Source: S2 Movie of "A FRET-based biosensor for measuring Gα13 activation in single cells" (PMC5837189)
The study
The authors build single-plasmid FRET biosensors for the G-protein subunit Gα13, and use them in living cells to study its activation by receptors and the effect of the RGS domain of p115-RhoGEF.

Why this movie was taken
It is the control for a companion movie of cells with a membrane-bound RGS domain (Lck-mCherry-RGS). Here primary human endothelial cells (HUVECs) express the Gα13.2 sensor (mTurquoise2-tagged Gα13, untagged Gβ, cp173Venus-tagged Gγ) plus Lck-mCherry without the RGS domain; the frames are labelled "Control". Single panel, widefield, 40x objective. Colour shows the smoothed YFP/CFP emission ratio, cool colours meaning a low ratio; the sensor is designed so that Gα13 activation lowers the ratio. Black is outside a mask made from the CFP signal. Lck-mCherry is not shown. Frames are 10 s apart; the printed clock (min:s) runs from 00:00 to 20:00. Thrombin (1 U/ml) was added at about 110 s. No scale bar; the related figure gives an image width of 54 µm, but it is unsure whether this applies to the movie.

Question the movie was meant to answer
Does the YFP/CFP ratio change after thrombin in control cells, and if so when and where, and does cell shape or area change?

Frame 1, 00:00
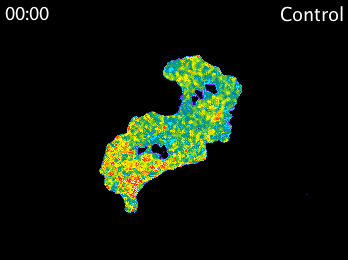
These endothelial cells carry a reporter for Gα13, the G protein that links thrombin receptors to the cell's contractile machinery. At rest, GDP-bound Gα13 sits with Gβγ at the plasma membrane, keeping mTurquoise2 on the α subunit close enough to Venus on Gγ for FRET. From other work, thrombin cleaves PAR1, which makes Gα13 exchange GDP for GTP. The heterotrimer then separates or rearranges, and the YFP/CFP ratio should fall. Active Gα13 recruits RhoGEFs such as p115-RhoGEF, and the resulting RhoA and myosin activity contracts endothelial cells and opens gaps between them. Because this control has Lck-mCherry without the RGS domain, nothing extra at the membrane should bind active Gα13.

Thrombin is still almost two minutes away, so this is the unstimulated baseline. The sensor gives an intermediate to high ratio, consistent with mostly intact heterotrimers, and the cell area is broadly spread with lobed margins and one short protrusion. The ratio is highest around the end bearing that protrusion and lower toward the opposite end. That could reflect uneven sensor stoichiometry, or two adjoining cells, rather than local Gα13 activity. The low-ratio rims at edges and mask gaps are probably weak-signal artefacts, so the change from this baseline is what will matter.

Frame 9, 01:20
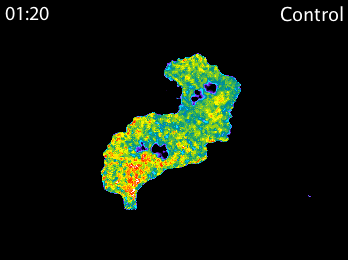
Gα13 stays in its resting state in these still-unstimulated cells: over 80 s the YFP/CFP ratio shows no sustained fall, so most sensor heterotrimers probably remain intact. Fine speckles of higher and lower ratio come and go between frames without spreading or lasting, which fits measurement noise better than local bursts of G-protein activation.

The broad difference between the two ends persists, with the ratio still highest near the base of the protrusion. Such stability makes transient signalling an unlikely cause and fits uneven sensor stoichiometry or two adjoining cells, although steady basal Gα13 activity cannot be excluded.

The cells remain spread. Their margins shift only slightly, with small lobes smoothing and the protrusion ending marginally shorter, probably routine edge remodelling or small changes at the mask threshold. Contractility driven by RhoA therefore shows no sign of rising before thrombin, leaving a steady baseline for both ratio and area.

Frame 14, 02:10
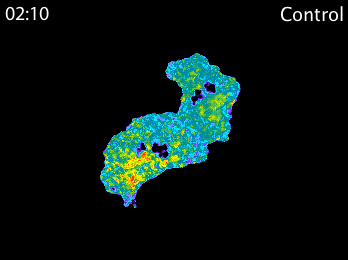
Thrombin is now activating Gα13 across these endothelial cells. The YFP/CFP ratio holds near baseline until about 01:50, the time of addition, falls visibly by 02:00 and drops much further by 02:10. A response within 10–20 s fits receptor-driven GTP loading of Gα13, with its mTurquoise2 separating or turning away from Venus on Gγ.

The fall spans both ends and no clear wave crosses the cells, as expected when thrombin reaches receptors over the whole surface. Higher ratios persist near the base of the protrusion and in a patch toward the opposite end. These places already started higher, and probably also hold sensor on internal membranes that thrombin receptors do not reach.

Total area has barely changed, so Gα13 activation precedes any major contraction. The lobed outer margin has smoothed and the protrusion has narrowed and frayed, possibly the first retraction through RhoA and myosin, although dim signal at the mask threshold could contribute.

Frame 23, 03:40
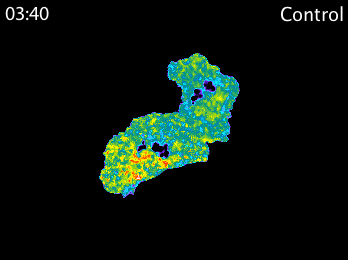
Gα13 activation peaks in these endothelial cells and then begins to decline. The YFP/CFP ratio is lowest near 02:20, about 30 s after thrombin, then climbs gradually through 03:40, so heterotrimers are probably re-forming as Gα13 hydrolyses its GTP and rebinds Gβγ. Endogenous RGS-containing RhoGEFs such as p115 may speed that hydrolysis (from other work, p115 appears to do so in intact cells, PMC9700851). From other work, thrombin cleaves each PAR1 only once, and β-arrestin-1 desensitises the cleaved receptor (PMC13091039), which would cut new activation even with thrombin still present.

Recovery starts everywhere, with no clear order. The middle of the cell area fell furthest and has regained at least as much of its drop as the two ends. It still looks lowest largely because its baseline was lower, so the reversal is incomplete but not clearly patterned.

The cells have now begun to lose area, which was steady before thrombin and is about 3% down by 03:40. Much of the loss in this interval is at the end bearing the protrusion: its frayed tip goes between 02:20 and 02:40, leaving a short stump. The onset within about half a minute of thrombin supports early retraction, plausibly driven by RhoA and myosin, while most of the outline still holds.

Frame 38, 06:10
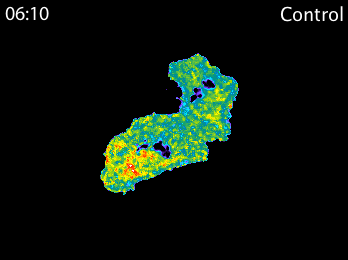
Gα13 continues to return to its resting state, but much more slowly than it was activated. Between 03:40 and 06:10 the YFP/CFP ratio creeps up in the middle and at both ends, with most of the gain after about 04:30. This slow phase suggests that GTP hydrolysis and rebinding to Gβγ now only slightly outpace residual activation, perhaps by receptors not yet desensitised or newly delivered to the surface. The end bearing the protrusion stays highest, as it was before thrombin, so that difference is better explained by sensor distribution than by lasting signalling.

The cells keep shrinking while Gα13 recovers: their area falls by another 3% or so, to about 94% of the starting value. The loss is no longer confined to the protrusion's stump. The lobed margin opposite the long straight one and the far lobe also begin to draw in, whereas the straight and concave margins hold. A tiny spike on the concave margin comes and goes, as it did before thrombin, so it is not a sign of new retraction.

From other work in these cells, thrombin raises RhoA activity within about 40 s, and it takes 10–15 min to return to basal (PMC4857094). Lasting RhoA-driven tension is therefore a plausible cause, but this sensor cannot show it.

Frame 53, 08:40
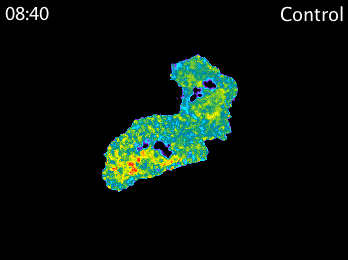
Gα13's recovery reaches its limit. The YFP/CFP ratio stays near its best recovery until about 07:40, dipping and returning on the way, and is then a little lower by 08:40 both in the middle of the cell area and at the end that bore the protrusion. The decline is small and much slower than the response to thrombin, so it is not evidence of a second activation. GTP loading and hydrolysis probably come close to balance, with a small pool of receptors still signalling. Slow photobleaching of Venus could also pull the ratio down. The end that bore the protrusion stays highest, in keeping with uneven sensor distribution.

The cells draw in slightly faster than before, and area falls from about 94% to 90% of its starting value. The last of the protrusion's stump and its fine tip merge into a smoother margin as that end recedes, and the lobed margin, the far lobe and the far lobe's outer side retreat as well. The straight margin holds. Contraction thus outlasts the Gα13 peak, as expected if RhoA and myosin keep pulling after the G protein has largely switched off, though RhoA is not seen here. The spike on the concave margin breaks into specks that come and go, which favours dim signal at the mask threshold, though a thin retraction fibre could look the same.

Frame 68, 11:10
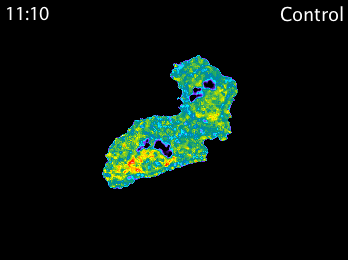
Gα13 settles at a level of activity slightly above its best recovery: the YFP/CFP ratio slips a little further until about 10:00 and then only flickers through 11:10, still well above the trough after thrombin. The dip through the middle of the cell area around 10:20 has partly reversed by 11:10, so it is better read as flicker on this lower level than as renewed signalling. Activation and GTP hydrolysis again seem roughly balanced. Slow bleaching of Venus, or a change in sensor thickness as the cells draw in, could account for the slip instead.

The highest ratio still lies inside the end that bore the protrusion. By 11:10 it looks more compact and sharply bounded, perhaps because sensor on internal membranes stands out, though a small focus change could do the same.

The cells go on contracting slowly, and about 12–13% of the starting area is now gone. Most of this interval's loss comes from the end that bore the protrusion and the lobed margin, with a little at the far lobe. The concave margin turns finely notched but holds its place. The internal mask gaps predate thrombin and do not widen progressively, which argues against simple dimming of CFP as the cause of the shrinking outline. They are also not openings torn in the cell layer.

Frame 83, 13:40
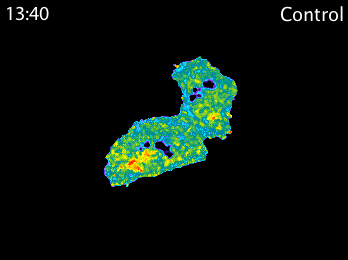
Gα13 now holds a true plateau, with no second activation and no further recovery. The YFP/CFP ratio only flickers through the middle of the cell area between 11:10 and 13:40. Strong Venus bleaching would have lowered it steadily, so bleaching is either slight or offset by continuing heterotrimer re-formation.

The high-ratio region inside the end that bore the protrusion keeps its place throughout, which makes a passing focus change a weaker explanation for its sharp look. A smaller patch also persists in the opposite half. Two stable patches fit two adjoining cells, each with an internal membrane pool of sensor away from thrombin receptors, though uneven sensor stoichiometry could do the same.

Contraction continues on this steady level of Gα13 activity: area falls from about 88% to 84% of its starting value. The end that bore the protrusion, the lobed margin and the far lobe all draw in, while the straight margin and the concave one hold. The notches on the concave margin smooth as its specks vanish. Because the internal gaps do not widen, dimming CFP is an unlikely explanation for the loss, and lasting actomyosin tension, plausibly through RhoA, fits better.

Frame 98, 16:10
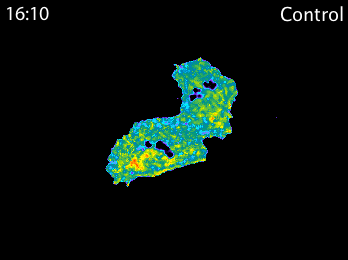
Gα13 signalling remains near its plateau, so 14 minutes after thrombin these cells still show neither renewed activation nor further recovery. The YFP/CFP ratio through the middle of the cell area rises and falls between frames without a clear trend. Both high-ratio patches stay in place. The end that bore the protrusion ends slightly lower, which could be flicker or an effect of its retracting edge.

The long, nearly straight margin beside the larger patch gains a thin high-ratio rim, clearest from 15:40 to 16:10. At 16:10 the opposite margin is low, and such a pairing fits a slight offset between the CFP and YFP images better than local heterotrimer re-formation.

The cells keep contracting, and area falls from about 84% to 82% of its starting value. Retraction is strongest at the end that bore the protrusion, which becomes more jagged and leaves two short points that could be retraction fibres where adhesions still hold. The lobed margin and far lobe also recede, while the straight margin stays put. The internal gaps do not widen, so this is unlikely to be CFP dropping below the mask threshold. Lasting RhoA-driven tension is a plausible cause that this sensor cannot report.

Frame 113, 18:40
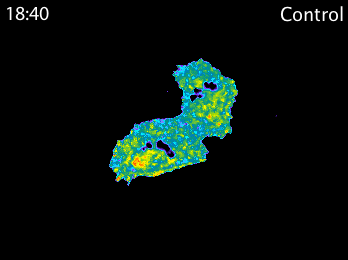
Gα13 stays near its plateau almost 17 minutes after thrombin, with activation and GTP hydrolysis apparently still roughly balanced. Through most of the cell area the YFP/CFP ratio flickers without a trend. The larger high-ratio patch brightens around 17:00 and then settles back in the same place, so this is not further heterotrimer re-formation.

The cells continue to draw in, from about 82% to 78% of their starting area. The end that bore the protrusion recedes steadily across the interval while its two points remain anchored, and the lobed margin opposite the straight one and the far lobe retreat too. Dimming CFP should also enlarge the internal mask gaps, yet these hardly change, so real, slow retraction is the better reading, with the points as possible retraction fibres. Lingering RhoA-driven tension is a plausible cause, although in other work RhoA sensors in these cells return to basal 10–15 min after thrombin (PMC4857094). Tension held by existing actomyosin, or weak re-spreading, may therefore matter by now. The far lobe's corner also becomes slightly more ragged.

The high-ratio rim along the straight margin persists opposite a low one, which still favours image misalignment over local signalling. Where the two points show a high ratio they are thin and dim, so their ratio is unreliable.

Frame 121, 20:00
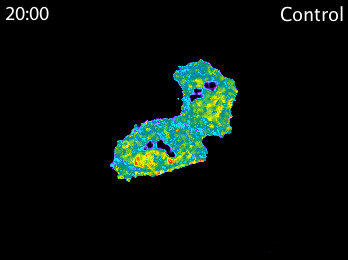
Gα13 ends the movie on its plateau, 18 minutes after thrombin, with no sign of a second activation. The YFP/CFP ratio rises slightly through the middle of the cell area around 19:20–19:30 and settles again by 20:00, within its usual flicker. A compact high-ratio spot strengthens from about 19:10 beside the gap next to the larger patch and stays in place. It could be sensor gathering on an internal membrane, but weak signal at the gap's edge could also produce it.

The cells are still contracting. The two points at the end that bore the protrusion, still anchored at 18:40, become shorter and blunter by 20:00, which fits retraction fibres losing adhesion under residual tension, although dim signal remains possible. That end and, less strongly, the lobed margin and far lobe draw in further, while the straight margin holds and the internal gaps do not widen.

Overall, these control cells show rapid, widespread Gα13 activation, slow partial recovery and a gradual contraction that begins within about half a minute of thrombin. By 20:00 they have lost about 23% of their area, much of it at the two free ends and along the lobed margin. Without the membrane-bound RGS domain, Gα13 activation was thus followed by clear, though slow, contraction here.

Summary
Thrombin receptors activate Gα13 in these endothelial cells. GTP loading separates or rearranges Gα13 and Gβγ, moving mTurquoise2 away from Venus and lowering the YFP/CFP ratio. From other work, active Gα13 recruits RhoGEFs that drive RhoA–myosin contraction.

The heterotrimers stayed near a steady baseline until thrombin arrived at about 01:50. Gα13 then activated across the whole cell area, with the ratio falling by 02:00, strongly by 02:10 and lowest near 02:20. Reversal was slower: the ratio climbed to its best, still incomplete, recovery at about 06:00–07:40, slipped a little by about 10:00, and then flickered on a plateau below baseline to 20:00. GTP hydrolysis and re-formation of heterotrimers probably came to balance residual activation, though bleaching could contribute.

Area held steady before thrombin, began to fall by about 02:20, and kept falling at roughly 1.3% of the starting area per minute, so about 23% was gone by 20:00. The protrusion frayed by 02:10, was a stump by 03:40 and was gone by 08:40. After that the end that bore it, the lobed margin opposite the straight one, and the far lobe all drew in.

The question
The movie clearly answers the first part: the ratio falls after thrombin in control cells. The fall begins within about 10 s, spans the cell area without a visible wave and is deepest near 02:20. Frames 01:50–02:20 show it, and 03:40–06:10 show partial recovery.

It also shows that shape and area change. Area is about 97% of its starting value at 03:40, 94% at 06:10, 88% at 11:10 and 77% at 20:00, while the long straight margin stays put. Contraction is gradual, not abrupt. The mask depends on CFP brightness, but the internal gaps do not widen, and two cells with the RGS domain, masked in the same way in the companion movie, do not lose area. Simple dimming is therefore unlikely. No untreated cells are shown, so the link to thrombin rests on the timing, and one field per condition cannot prove the RGS effect.

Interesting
1. Gα13 recovery stops below baseline and slips slightly between about 07:40 and 10:00. Some receptors may keep signalling, or Venus may bleach. I am fairly sure of the incomplete recovery, unsure of its cause. Adding a PAR1 antagonist or hirudin during the plateau, with an unstimulated bleaching control, would separate these.

2. Two high-ratio patches, each near a cluster of mask gaps, persist from before thrombin to 20:00. They could be sensor on internal membranes, perhaps Golgi, beyond the receptors' reach, or uneven sensor stoichiometry in two adjoining cells. The patches are real; their identity is a guess. Golgi, nuclear and VE-cadherin markers with confocal imaging would test it.

3. Contraction is polarised and long outlasts the Gα13 peak: the ends and lobed margin draw in at a nearly constant rate while the straight margin holds. In other work, RhoA sensors in these cells return to basal 10–15 min after thrombin (PMC4857094), yet area here is still falling at 20:00. Adhesions may resist tension at the straight margin. I am sure of the pattern, less of the mechanism. Imaging RhoA and paxillin, with a ROCK inhibitor and a constant membrane marker for the outline, would test it.

